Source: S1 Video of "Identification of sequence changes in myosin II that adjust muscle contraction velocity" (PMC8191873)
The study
The authors compare myosin II sequences across mammals of different body mass, then test selected residues of β-myosin (the slow skeletal and cardiac muscle isoform) using purified proteins. The chimera is the human β-myosin motor domain with 9 residues replaced by those found in rat.

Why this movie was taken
It is an in vitro motility assay with no cells. Myosin motor fragments (S1), expressed in mouse C2C12 myotubes, are fixed to a nitrocellulose-coated surface through a C-terminal affinity tag. Rabbit actin filaments labelled with rhodamine-phalloidin (bright on dark) lie on top, with 2 mM ATP, at 20°C. Only actin is visible; the myosin is unlabelled. Left panel, 'WT': human β-myosin S1. Right panel, 'Chimera': the chimera S1. Widefield fluorescence; the methods give 0.46 s per frame for these assays, but no clock is printed and the playback interval of this file is not stated. A scale bar is at lower right; its length is not given.

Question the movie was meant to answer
How do actin filaments move over each of the two myosins, and does their speed differ between the panels?

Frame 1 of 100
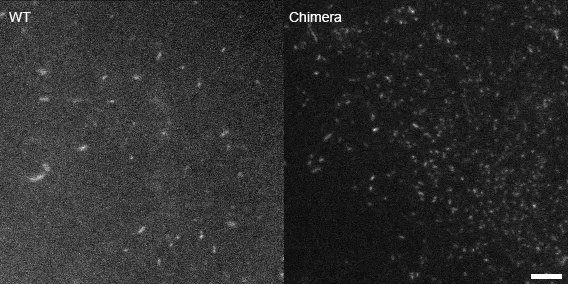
Two versions of one motor are being compared here with everything else in muscle stripped away. Unlabelled β-myosin heads (S1) are tethered by their tails to the surface, and only the rhodamine-phalloidin actin lying on them is visible. From other work, each head binds actin, swings its lever arm as phosphate and then ADP leave, and lets go when ATP binds. Many heads working out of step make a filament glide, pointed end leading. Unloaded speed is thought to depend on stroke size and on how long each head stays attached, which in β-myosin is set largely by slow ADP release, although attachment kinetics can contribute too [PMC8560993]. The chimera asks whether nine rat residues, from a small mammal with a fast heartbeat, are enough to speed up the human motor.

Actin is present on both surfaces, mostly as short filaments that appear as dots or stubby rods. The longest WT filament is slightly bowed, as a flexible polymer held by several heads could be, and a shorter one lies so close to its end that the two almost read as one arc. The chimera field holds many more filaments, crowded to one side, which probably reflects actin loading or shearing and says nothing about motor speed. A single frame cannot show which filaments are gliding, or how fast.

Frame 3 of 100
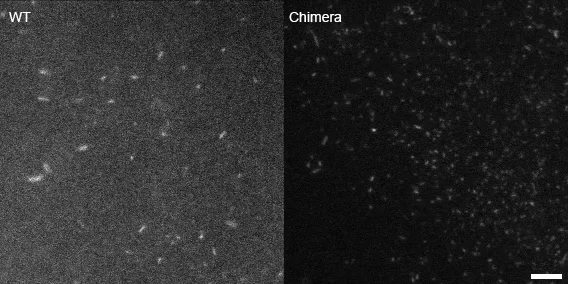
Heads on both surfaces are already moving actin, since individual filaments have shifted by less than about a filament length and in different directions. In the WT field, a few short rods move slightly while neighbours stay nearly in place. In the sparse part of the chimera field, an angled rod has moved along its axis and a small cluster has rearranged, while a bright filament nearby barely moves. Such mixed directions argue against stage drift or flow and fit heads pulling each filament along its own polarity. The nearly still ones may be held by inactive heads that do not release with ATP, though very slow gliding would look the same.

The steps are too small to rank the motors by eye, and crowded chimera filaments are hard to match across a skipped frame. The chimera field dims as a whole, so this need not mean actin is detaching.

The longest WT filament and its short neighbour stay separated by a narrow gap, as two independent filaments would.

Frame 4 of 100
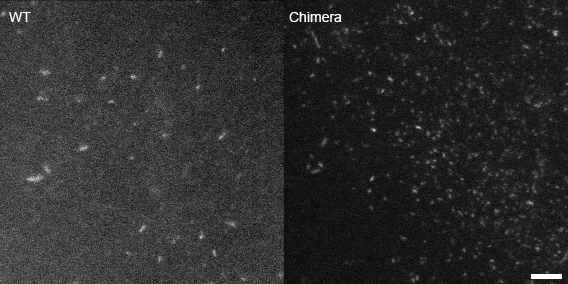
Both motors move actin only a little in this single step, as expected if many heads attach and stroke one after another. Several short WT filaments shift or tilt by less than their own length, while the rod near mid-field on the left barely moves. In the sparse part of the chimera field, the ring-like cluster rearranges again and the angled rod creeps along its axis, while the bright filament between them stays put, so motility remains mixed on both surfaces. These steps are too close to the noise to rank the motors.

The chimera field brightens again, which supports the view that its earlier dimming was not actin loss. Hazy, curved actin signal shows among its crowded filaments, probably loosely bound or out-of-focus actin, though neighbouring dots could blend to look the same.

The long WT filament and its short neighbour keep their gap.

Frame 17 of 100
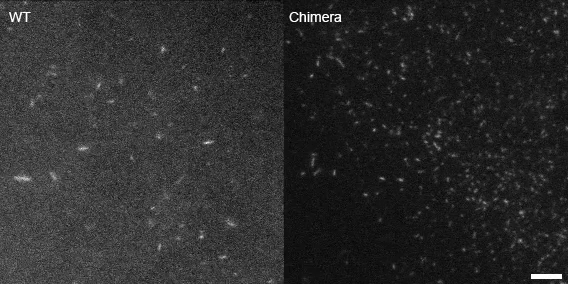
Gliding is now unmistakable on both motors, because displacements have added up in consistent directions, as expected when many heads take over from one another along each filament. The long WT filament and its short neighbour glide apart, which shows they differ in polarity, since flow would carry them together. Another WT rod, right of mid-field, travels along its axis while turning, whereas the mid-field rod on the left and several WT dots stay pinned, probably by heads that fail to release with ATP.

On the chimera, the long filament near the upper left edge glides and bends, its body following a curved path as new heads capture the leading end. It advances about 0.9 of the scale bar. The angled rod covers about 0.5 and reaches the former ring-like cluster, whose members spread apart. Mobile WT rods cover about 0.2 to 0.5, typically 0.3.

The lead is not confined to these two. Several other chimera filaments cover 0.6 to 0.8, while others move at WT pace or stay pinned. Faster cycling, perhaps through quicker ADP release, would fit this pattern, but the ranges overlap and the images do not report the step. One lower WT rod fades away, probably detaching or leaving focus.

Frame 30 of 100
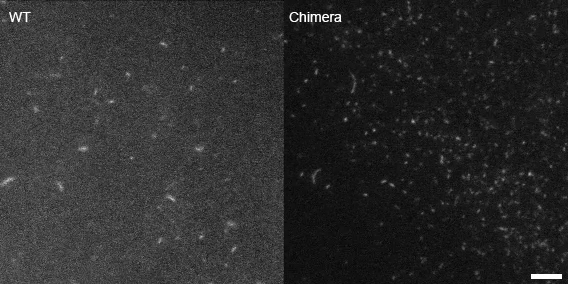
Myosin heads keep carrying actin along on both surfaces, and each mobile filament follows its own path. The two neighbouring WT filaments continue apart. The left one bends as it nears the field edge, probably because new heads catch its thermally wandering front tip and the body follows. The mid-field rod on the left stays pinned, and another WT filament sharpens and blurs while advancing little, as if loosely tethered by too few heads.

On the chimera, the long filament curves onto a new heading without stalling. It covers about one scale-bar length, roughly twice the quickest WT rods and nearly three times a typical one. The rod that reached the cluster closes on a neighbouring filament into a V and then an arc-shaped outline, which is two overlapping filaments, since they were separate just before.

Other chimera filaments range from pinned, through WT pace, to about 0.7 of the scale bar, against 0.5 for the quickest WT rod. Faster ADP release could explain the upper end, but uneven head density or drag from inactive heads could also spread these speeds.

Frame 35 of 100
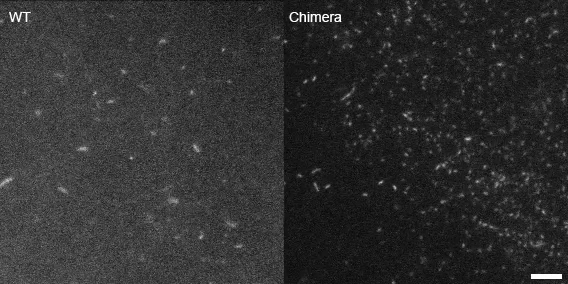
The heads on both surfaces keep passing actin forward, and the chimera filaments differ most in how far they travel. The long chimera filament glides out of its curve and nearly straightens on a diagonal heading, its tail following its tip, as expected when new heads capture the leading end. It covers about 0.4 of the scale bar, at least twice the distance of mobile WT rods, which advance by less than 0.2. Several shorter chimera filaments cover 0.25 to 0.35, so the lead does not rest on one filament. Faster ADP release could explain this, but two small chimera filaments that separate nearby move only about as far as WT rods, and others stay put.

The chimera arc opens into two pieces, as expected of two filaments that were separate before they overlapped.

The WT mid-field rod remains pinned. A lower WT filament fades, by detachment or loss of focus. Crowded chimera actin forms loose rows, which could be co-alignment or chance.

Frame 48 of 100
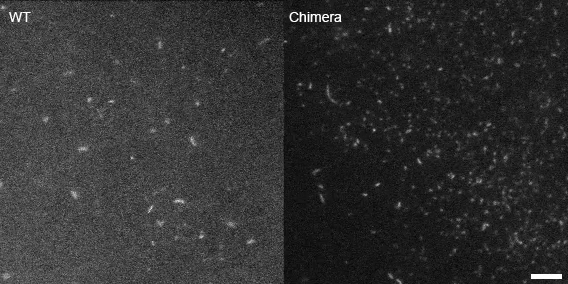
The chimera heads still carry several traceable filaments faster than WT heads carry theirs. The long chimera filament's leading end swings through a new hook, its body following, and covers about twice the distance of the quickest WT rods. A short filament right of the sparse cluster covers roughly 1.4 times that distance, and two short filaments enter one behind the other at the lower edge, seen too briefly to rank. The long WT filament leaving at the left edge keeps pace with short WT rods, so length alone probably does not explain the lead. Faster ADP release would fit, but motility cannot identify the step.

Not every chimera filament is fast: two small ones beside the leader move at or below WT pace, and others stay pinned, as does the WT mid-field rod. Inactive heads or uneven head density could hold these back.

The crowded chimera rows noted earlier break up, favouring chance alignment. A lower WT filament sharpens, then glides, probably having settled onto more heads.

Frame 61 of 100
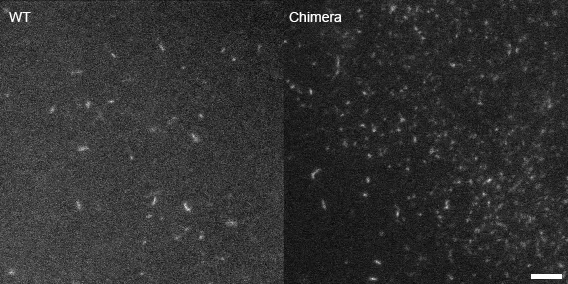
The chimera heads keep several filaments clear of WT at once, and their lead is steady. The long filament is drawn out of its hook, tail following tip. It covers nearly one scale-bar length, about three times the distance of mobile WT rods, which include one that turns sharply as its front is redirected. A short filament at the edge of the crowd covers roughly twice the WT distance. The two short filaments from the lower edge diverge and both move at about twice WT pace or more, the leading one less than the other. Quicker release from actin, perhaps through faster ADP loss, would fit, provided both panels share one frame interval.

Other chimera filaments still move at WT pace or stay pinned, as does the WT mid-field rod, so inactive heads probably add drag on both surfaces. Two small chimera filaments meet and overlap, with no sign that they join. A gliding WT rod at the lower right vanishes abruptly, probably by detaching.

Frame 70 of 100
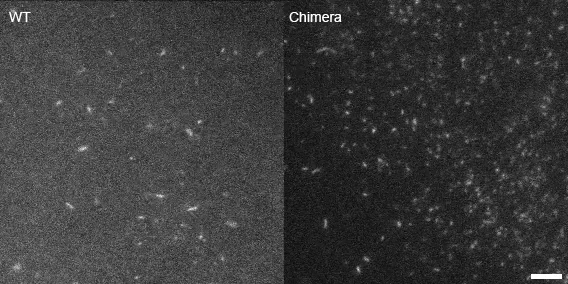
The chimera heads keep most traceable filaments ahead of WT, including filaments gliding almost straight. One rod in the sparse area advances smoothly by about 0.6 of the scale bar, and the small filament above a pinned dot goes about half a bar, against 0.2 to 0.3 for mobile WT rods. The long filament's front swings to one side and its body follows, so it stays the leader. The lower-edge pair moves at different speeds, the slower one little faster than the quickest WT rods. That spread fits uneven head density or drag layered on a faster motor.

Three lower WT rods turn onto new headings without losing pace, each still covering about 0.2 to 0.3. Their long axes keep following the direction of travel, as if new heads catch the front tip and the body is drawn after it, so they are not swivelling about a single head. The mid-field rod stays pinned.

The two small chimera filaments that met earlier pass through a bent, V-shaped outline and come apart again, so heads kept driving each one separately.

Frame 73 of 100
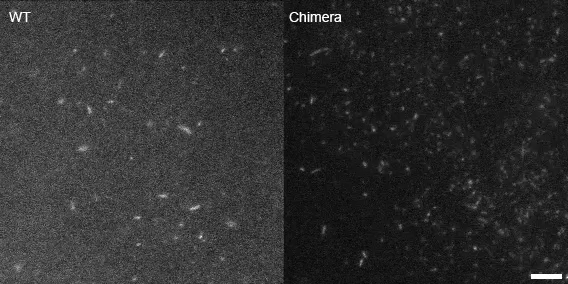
Both motors keep to the pattern already set over this short interval, with the chimera heads still ahead. The long chimera filament leaves its bend and straightens along a diagonal, its body drawn into line behind the front. It and the rod in the lower sparse area each advance by about 0.2 of the scale bar, while most mobile WT rods cover about half that. Nearby, the trailing filament of the lower-edge pair closes on its slower partner until they lie almost end to end. One chimera surface thus drives neighbours at different speeds, probably through uneven head engagement or drag.

One WT rod right of mid-field unbends and shifts nearly as far as those chimera filaments, though part of that is its shape changing. Another WT rod, lower left, advances about 0.1 while turning, among the quicker WT rods here. The mid-field rod and several chimera dots remain pinned.

The chimera field's dimming is global, so it is not evidence of actin loss.

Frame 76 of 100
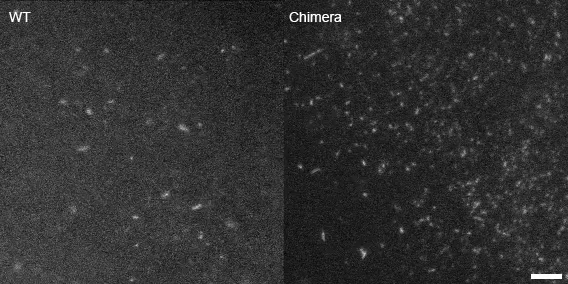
The chimera heads keep their roughly twofold lead, now with neighbouring filaments running into each other. The long filament finishes leaving its bend and glides almost straight, about 0.2 of the scale bar, as does the rod in the lower sparse area. Most mobile WT rods creep about 0.1, including the two lower ones that keep shifting along their axes.

In the lower-edge chimera pair, the trailing filament closes the remaining gap and runs onto its slow partner, so the two now form one compact, brighter V. They probably overlap while the heads beneath still drive them separately; end-to-end joining would need them to move on together, which is not yet visible.

The spread persists: one small chimera filament moves only at WT pace, and several dots stay pinned, as does the WT mid-field rod, again fitting uneven head engagement or inactive heads. The chimera field brightens again as a whole, so its earlier dimming was not actin leaving.

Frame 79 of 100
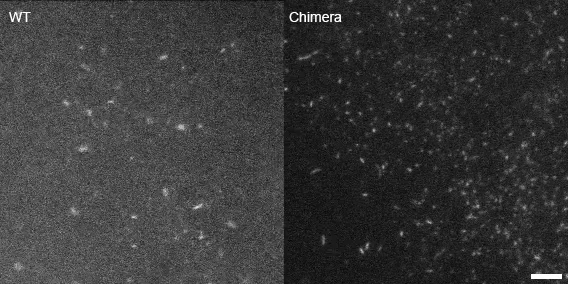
The heads beneath the chimera's lower-edge pair keep driving the two filaments independently. Their compact V opens into a U and then into two separate pieces with a gap between them. The pair was separate before it met, so this was a brief crossing that ended as each filament continued along its own polarity, with no end-to-end joining.

The long chimera filament advances nearly 0.2 of the scale bar, a little less than before, and its front turns onto a shallower heading while the rear keeps the old one, as if new heads have captured the tip. The rod in the lower sparse area covers about 0.15, only slightly more than the quickest WT rods, so the chimera's lead is not uniform over short intervals. A small chimera filament left of a nearly still rod fades out, probably by detaching or leaving focus.

Most WT rods creep less than 0.1. One lower rod turns upright while advancing about 0.1, its usual pace, and the mid-field rod remains pinned.

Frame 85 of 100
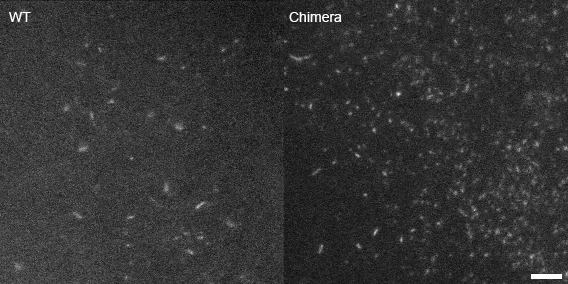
The heads under the former lower-edge chimera pair now carry its two filaments well apart, which confirms that the V was an overlap or crossing, not an end-to-end join. One glides away, covering about half the scale bar. The other barely moves at first and then creeps off about 0.2, so neighbours on one surface still differ in speed, probably through uneven head engagement or drag.

The long chimera filament loses its lead. Its front bends round so that the body forms a shallow U, and it advances only about 0.25, roughly half its recent pace. A few strongly bound or inactive heads could brake it, though this is a guess. The lower sparse rod also covers about 0.25 while tilting.

Mobile WT rods cover about 0.1 to 0.2, so the chimera's lead persists but overlaps the WT range. The lower-left WT rod, at just over 0.2 along its axis, is the quickest of them. Another WT filament sharpens near the lower rods, probably settling onto heads. The mid-field rod stays pinned.

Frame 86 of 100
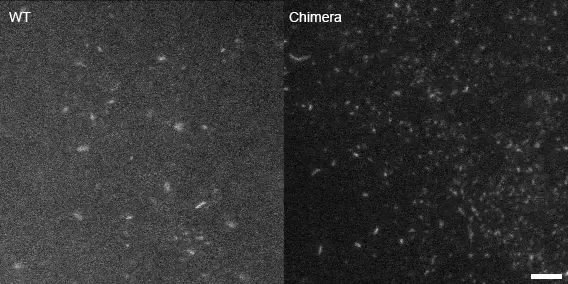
Neither motor carries actin far enough in this single step to change the comparison. The heads need several frames of cycling before gliding rises clearly above noise. The long chimera filament keeps its shallow U and barely advances, so the slowing noted earlier has not visibly reversed, though one step cannot show whether it has stalled. The short chimera rods in the lower sparse area shift by only a few hundredths of the scale bar, and WT rods by about as little or less. The WT mid-field rod remains pinned.

The lower-left WT rod looks broader and fainter in place, which could be a loosely held filament wobbling or a slight loss of focus. A thin streak appears among the crowded chimera filaments. It may be a weakly bound filament reaching the surface, but seen only once it could equally be chance alignment. Chimera actin dims across the whole field again, so this is not evidence of detachment.

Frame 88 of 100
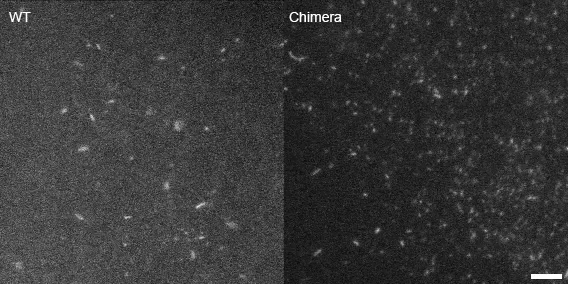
The long chimera filament stays slow. Its rear is drawn in by about 0.1 of the scale bar and its front rises more steeply near the panel edge, turning the shallow U into a hook, while its body as a whole advances only about 0.05. That is well below its earlier pace and near that of WT rods. Braking heads under the bent front would fit, but this is a guess.

In the lower sparse area, two chimera rods keep their usual pace at about 0.1, and the lowest does so while turning by roughly 45 degrees, so the turn costs it no ground. The brighter rod beside them, which had glided quickly away from its crossing partner, now barely moves. One chimera filament can thus run fast and then nearly stop, as an inactive head caught on the way could cause.

Mobile WT rods cover at most about 0.1. One lower rod turns upright while creeping, and the mid-field rod stays pinned. The lower-left WT rod is sharp again, so its blur was a brief wobble or focus change. The thin chimera streak does not persist, favouring chance alignment or very loose binding.

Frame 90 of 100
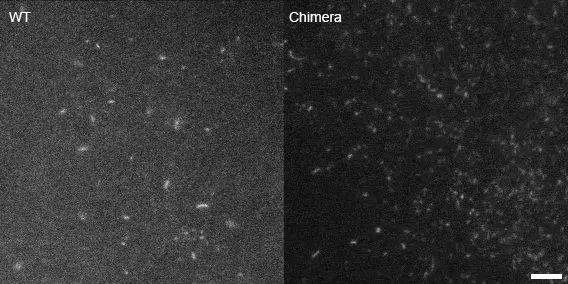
The heads under the long chimera filament move it no faster than WT heads move theirs. It keeps its hook and advances only about 0.1 of the scale bar, so its slowdown continues. A short chimera filament, first seen at the panel edge, glides in just behind its hook. In the lower sparse area two rods cover about 0.1, one turning flatter, while the rod that had run fast after the crossing remains nearly stopped. WT rods cover up to about 0.1, so this short interval cannot rank the motors.

At the crowd's edge, a bright chimera spot advances about 0.1 while dimmer actin behind it forms a beaded diagonal chain. This could be one bent filament drawn straight or several that happen to line up.

The long lower WT rod flattens into a slight bow, either because its ends are caught on different headings or because it flexes thermally between attached heads. The lower-left rod blurs again while others stay sharp, favouring a loosely held filament over a general focus change. The mid-field rod remains pinned, and the chimera's dimming is again field-wide.

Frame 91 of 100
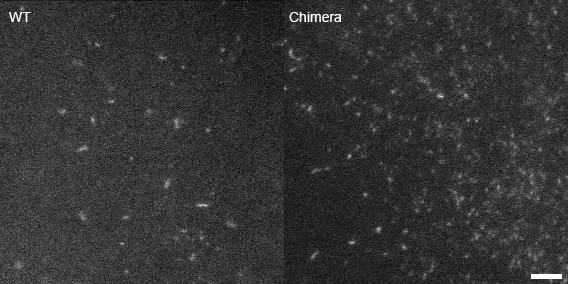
The heads on both surfaces complete too few cycles in this single step to change the comparison: the short rods in the chimera's lower sparse area shift by less than 0.1 of the scale bar and WT rods by about as little, while the WT mid-field rod stays pinned.

The clearest change is in shape. The long lower WT rod loses its slight bow and lies straight almost in place. A bend that relaxes this fast is more probably thermal flexing between a few attached heads than a lasting pull on two headings.

The long chimera filament's hook looks steeper and more broken up along the panel edge, partly because the field is hazier. The short filament just below it had already glided in from the panel edge, so it is a neighbour and not a fragment. At the crowd's edge, the bright spot hardly advances and the dim chain behind it persists but blurs, leaving its identity open. The chimera field brightens as a whole, so newly visible dots need not be newly bound actin.

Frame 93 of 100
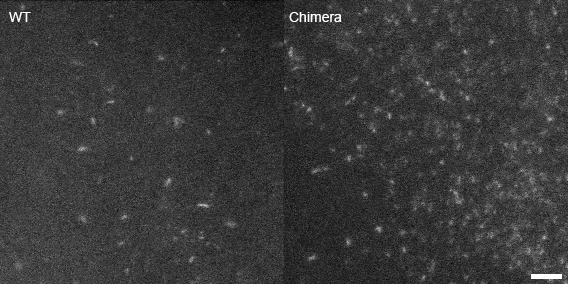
The heads on both surfaces move actin only slightly over these two steps, too little to alter the comparison. In the chimera's lower sparse area, one short rod advances about 0.1 of the scale bar while turning upright, and the lowest flattens and shifts a little less. The bright one beside them, which had glided fast after its crossing, is still nearly stopped, so its pause has lasted several frames. The quickest WT rods cover about 0.1, the long lower one tilts slightly and the mid-field rod stays pinned.

The long chimera filament lies steeply along the panel edge and the foot of its hook is barely resolved. Haze over the whole chimera field could hide it, so this does not show the rear being drawn in. At the crowd's edge, the chain behind the bright spot keeps its diagonal line through all these frames, which makes a chance flicker less likely but does not separate one filament from several in a row. The chimera background brightens field-wide, so changes among crowded filaments need not mean new binding.

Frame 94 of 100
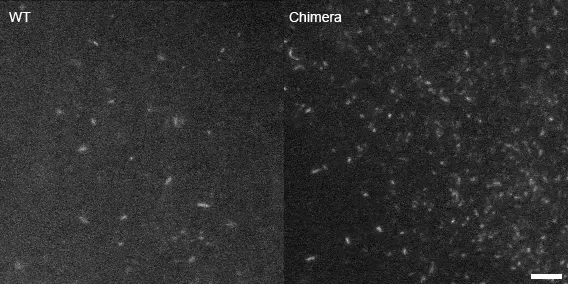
Neither set of heads has moved actin far enough in this single step to change the comparison. In the chimera's lower sparse area, the short rods shift by less than 0.1 of the scale bar, and the lowest lies a little flatter. The WT rods barely move, including the long lower one, and the mid-field rod stays pinned.

The long chimera filament again shows a curved foot at the panel edge, with the small filament still separate below it, so haze had only hidden the foot. The chain at the crowd's edge now looks like separate short pieces, the lower one lying flatter than the chain did. That favours several neighbouring filaments over one long one, though a bent filament partly out of focus remains possible.

Crowded chimera filaments resolve from haze into distinct dots and rods all at once, which fits sharper imaging better than a burst of new actin binding.

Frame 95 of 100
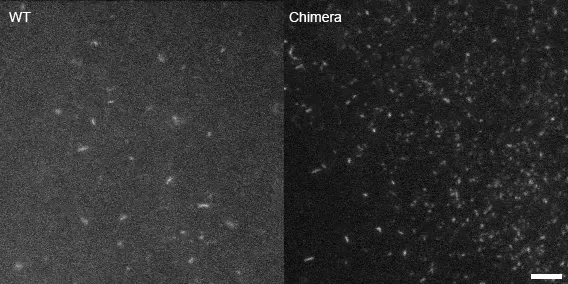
The heads on both surfaces complete too few cycles in this single step to change the comparison. Short rods in the chimera's lower sparse area shift by well under 0.1 of the scale bar, and the mobile WT rods move about as little. The long lower WT rod lies slightly flatter, within the range of its earlier flexing, and the mid-field rod stays pinned.

At the crowd's edge, the bright lower piece of the former chain creeps about 0.05 of the bar, while the dimmer actin above stays separated from it by a gap and now looks forked. That again favours several neighbouring filaments, probably each held by its own heads, over one long filament.

The long chimera filament's foot now almost meets the small piece below it. They may be touching or overlapping, but blur could close so narrow a gap, so this is no evidence of joining. Crowded dots sharpen together, again pointing to imaging, not new binding.

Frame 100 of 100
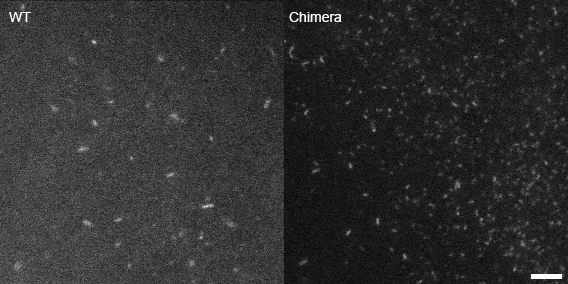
Both motors keep gliding to the end, with most traceable chimera filaments ahead over these five steps. The bright piece of the crowd-edge chain glides steadily by 0.25 to 0.3 of the scale bar without drawing the dimmer actin along, which supports separate filaments. All three lower sparse chimera rods cover about 0.2 to 0.25. The lowest does so while its angle changes, and the one that had stopped after its crossing glides off again, so its stop was a pause and not permanent pinning.

The quickest WT rods cover about 0.15 to 0.2, one while turning flatter, and the mid-field rod stays pinned. A WT filament sharpens at the edge nearest the chimera panel, probably settling onto heads.

The long chimera filament has nearly stopped as an arc. The small filament that had entered at the panel edge glides away from it, so the two did not join.

Across the movie, a typical mobile chimera filament travels about 1.6 times as far per frame as a typical mobile WT one, and the fastest outpace WT two- to threefold, while slower ones overlap. Faster detachment, perhaps through quicker ADP release, would fit, assuming equal frame intervals; these images cannot identify the step.

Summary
Surface-tethered β-myosin S1 heads bind actin, swing and release it with ATP. Many heads working out of step make a filament glide, and new heads that catch the front tip set its path. Gliding is already under way when the recording starts and is unmistakable by frame 17 (about 7 s, if the methods' 0.46 s per frame holds). Two neighbouring WT filaments glide apart, so the motion is not flow. Chimera heads carry one long filament through successive bends (to frame 76, about 35 s), usually at more than twice the pace of mobile WT rods. Several other chimera filaments also outrun WT from the first interval onward. From about frame 79 (about 36 s) the long filament slows, and it nearly stops by the end. Short rods on both surfaces turn often but keep gliding as they do. Some filaments stay pinned throughout, including the WT mid-field rod. The recording ends at frame 100 (about 46 s).

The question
Answered for this pair of fields. Actin glides on both motors, in many directions and at uneven speeds. Followed frame by frame, mobile WT filaments have a median of about 0.025 scale bars per frame, with few above 0.03. Mobile chimera filaments have a median of about 0.04, roughly 1.6 times WT. A quarter exceed 0.05 and the long filament reaches nearly 0.08. The difference holds in sparse and crowded areas and in every part of the movie. From frames 76 to 100, a lower sparse chimera rod travels about 1.1 scale bars, while mobile WT rods cover roughly 0.3 to 0.7. The ranges overlap, pinned filaments occur on both surfaces, and many crowded chimera filaments can be followed only briefly. The comparison assumes equal frame intervals and magnification, and one field per motor gives no spread between preparations. Quicker ADP release is an inference; the movie reports no kinetic step.

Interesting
1. *Pinned and pausing filaments.* The WT mid-field rod never moves. One chimera rod runs half a scale bar after a crossing, nearly stops from about frame 86 to 97, then glides on, and the long filament slows to a near halt. Inactive, ATP-insensitive heads may act as brakes. The behaviour is clear, the cause moderately likely. Test: block dead heads with unlabelled actin, then remeasure. Spinning the myosin down with actin and ATP also raises the motile fraction, but can itself lower sliding speed [PMC6494787].

2. *Turning without slowing.* WT rods lie along their direction of travel (median mismatch about 7 degrees) and cover as much ground through turns of 30 to 50 degrees as when gliding straight. That argues for steering at the front tip and against swivelling about one head. Fairly sure for WT; many chimera filaments are too dot-like to show an axis. Head density could still differ between the surfaces. Test: vary S1 density on both and compare speed and path curvature.

3. *Filaments meet and part.* The lower-edge chimera pair, separate beforehand, forms a V at frame 76, opens by frame 79 and is well apart by frame 85, each filament continuing on its own way. Heads drive crossing filaments independently. Fairly sure. Test: mix actin labelled with two dyes and follow the encounters.

